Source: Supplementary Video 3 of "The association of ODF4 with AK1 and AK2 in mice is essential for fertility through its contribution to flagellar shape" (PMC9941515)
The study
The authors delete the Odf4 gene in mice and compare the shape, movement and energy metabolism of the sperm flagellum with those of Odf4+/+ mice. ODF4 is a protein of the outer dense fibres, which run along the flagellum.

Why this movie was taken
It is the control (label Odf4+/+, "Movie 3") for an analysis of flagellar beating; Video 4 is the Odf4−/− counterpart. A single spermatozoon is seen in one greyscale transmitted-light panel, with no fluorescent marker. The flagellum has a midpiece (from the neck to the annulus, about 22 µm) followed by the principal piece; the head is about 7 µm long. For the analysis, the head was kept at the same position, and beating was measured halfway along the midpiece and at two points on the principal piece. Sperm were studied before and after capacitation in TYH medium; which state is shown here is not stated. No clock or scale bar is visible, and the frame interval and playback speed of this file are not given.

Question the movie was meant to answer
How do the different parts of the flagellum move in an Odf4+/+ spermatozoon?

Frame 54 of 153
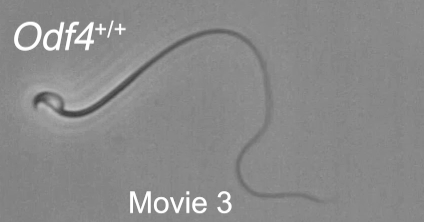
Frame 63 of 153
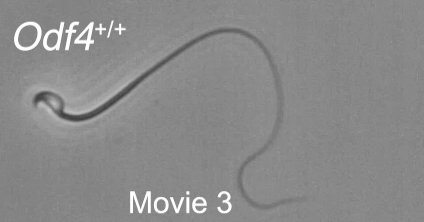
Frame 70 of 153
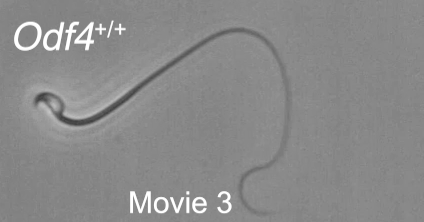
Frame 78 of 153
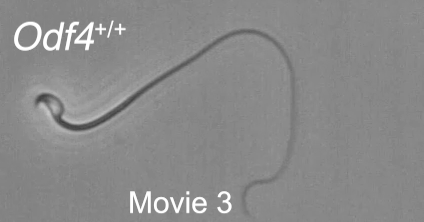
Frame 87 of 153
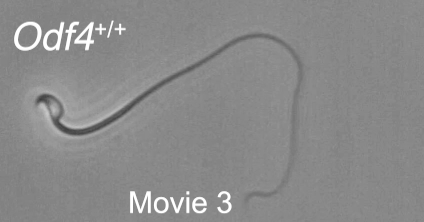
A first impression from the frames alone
The zone around the annulus never clearly turns anti-hook, although both the midpiece and the principal piece do. Seen: the midpiece anti-hook arc stays in the third nearest the neck and does not cross the annulus zone. That zone passes from pro-hook to straight (about 63-74) and then back to pro-hook. The principal piece's later main anti-hook bend starts separately from a faint curve farther out (about 78-98), with a gentle pro-hook curve between it and the midpiece arc. The two anti-hook bends are therefore not one travelling bend. Inference: the annulus region may act as a curvature node separating two partly independent oscillators, through the drop in stiffness where the mitochondrial sheath ends, a difference in dynein regulation or a local shape bias. The annulus position is inferred from the stated 22 µm, not seen.

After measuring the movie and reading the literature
Mouse sperm tail barely reverses at its junction
In the one beat of one normal mouse sperm that was filmed, the junction between the first two parts of the tail straightened but did not clearly bend the other way, whereas in the only other normal sperm that could be measured this region bent both ways.

What is missing comes first. The claim needs many beats, in several hook-oriented sperm, with curvature plotted on both sides of the annulus. The movies do not allow it: Movie 3 shows about one midpiece beat of one sperm, and the only other measurable Odf4+/+ sperm, in Movie 5, speaks against a general rule.

A mouse sperm tail is bent by waves that travel outward from the neck. The first reader noted that the stretch around the annulus never clearly bends to the anti-hook side, though its neighbours do. In Movie 3 this holds, for 1 of 1 beat. The movie has 58 distinct images, repeated to 153 frames. The tail gets abruptly thinner and paler at 21.4 µm from the neck, which fits the annulus. There, curvature falls from a pro-hook +0.05/µm to no lower than -0.004/µm, and at 24-30 µm to about -0.002/µm, with noise 0.002. At 11 µm it reaches -0.07/µm and at 60 µm -0.14/µm. The swing is smallest at 21-23 µm, as a shallow dip rather than a true node.

One part was wrong. The midpiece anti-hook arc is not limited to the third nearest the neck; it reaches 19-22 µm, the whole midpiece, and just touches the annulus in frame 98. In frames 70-73 the region from 19 to 32 µm is straight within noise, so the gap between the two bends is then almost nil. The principal-piece bend is separate at about 31-36 µm by frame 76 and travels outward.

In Movie 5 the region judged from darkness to hold the annulus bends one way in 12 and the other way in 6 of 18 frames. Hook side and state are unknown there, but one-way bending is excluded for that cell.

The ordinary explanation is a shape bias. Tethered wild-type mouse sperm are already known to be anti-hook in the midpiece and pro-hook in the principal piece on average (PMC8159377). This cell shows the same, with mean curvature zero near 19 µm. A small swing on a pro-hook offset straightens without reversing. The timing is not explained so: the zone past the annulus is straightest about 30 file frames before the distal midpiece peaks. That difference is soft, since the midpiece peaks are broad (frames 73-111) and the other minimum is near zero. An elastic counterbend or a second bend generator could give it. Fig. 6 reports different midpiece and principal-piece frequencies, but another tethered mouse sperm beats at one primary frequency along its length (PMC6357160).

Seen: weak reversal at the junction in one beat. Untested: every cause, including stiffness, dynein regulation and two oscillators.

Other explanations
1. Two partly independent oscillators meeting at the annulus (about 20%). The test it needs, many beats with the phase at 15, 22, 30 and 40 µm, cannot be run: there is one beat. For: the timing difference; different beat frequencies of midpiece (4.2-4.5) and principal piece (5.3-6.7), and a beating principal piece with a still midpiece in Odf4-/-. Against: in Movie 5 one-signed curvature runs on through the region in frames 8 and 13; another tethered mouse sperm has one 11 Hz primary frequency along its length (PMC6357160).
2. Elastic counterbend to the midpiece arc (about 30% as a contributor, overlapping the best explanation). For: the pro-hook curve at 30 µm peaks about frame 100, with the arc. Against: at 40 µm it keeps growing to about frame 135 while the arc relaxes (plot). No passive or demembranated control was measured.
3. Tethering, rolling or projection (about 10%). Against rolling: the head hook stays in profile and tracked length stays about 460-540 px. A free sperm of this quality is not available, so an effect of holding the head is untested.
4. Tracing or smoothing artefact (under 5%). Against: the near-zero minimum survives an eightfold smoothing range, and the same trace finds the clear anti-hook bends at 11 and 50 µm.

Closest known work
Nearest: PMC8159377 (opened). Tethered wild-type mouse sperm, hook-oriented: the mean shape is anti-hook in the midpiece and pro-hook in the principal piece. Same: the sign pattern. Left as new: only that the curvature swing was smallest at the visible annulus, and that the region did not clearly reverse, in one beat; I found no such statement in the passages read.
PMC12218091 (opened): hook-referenced curvature kymographs of wild-type and Ccdc112-null sperm; wild-type flexible along all segments. No annulus node in the passages read; its figures were not seen, and they could show one.
PMC3854790 (opened): the Cris-null midpiece always stays anti-hook, wild-type switches; one-sided bending of a region is known, but of the midpiece of a mutant.
PMC6357160 (opened): one primary frequency along a tethered mouse sperm, which speaks against independent oscillators.
PMC4354980 (opened): waveform asymmetry and rolling; nothing on the annulus in the passages found.

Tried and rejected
First tracer: failed near the label (frames 1-3) and mis-seeded the head in frames 148-153; reseeded from the neck, frames before about 14 dropped. In Movie 5 the dark particle first taken for a droplet at the annulus drifted from about 161 to 235 px along the flagellum, so it was dropped as a marker and the darkness profile used instead; traces beyond it failed and were discarded. Movie 4 cannot test the idea because the annulus is in the hairpin. Title and abstract searches for counterbend and for annulus mechanics showed no direct report, which is weak evidence of absence.

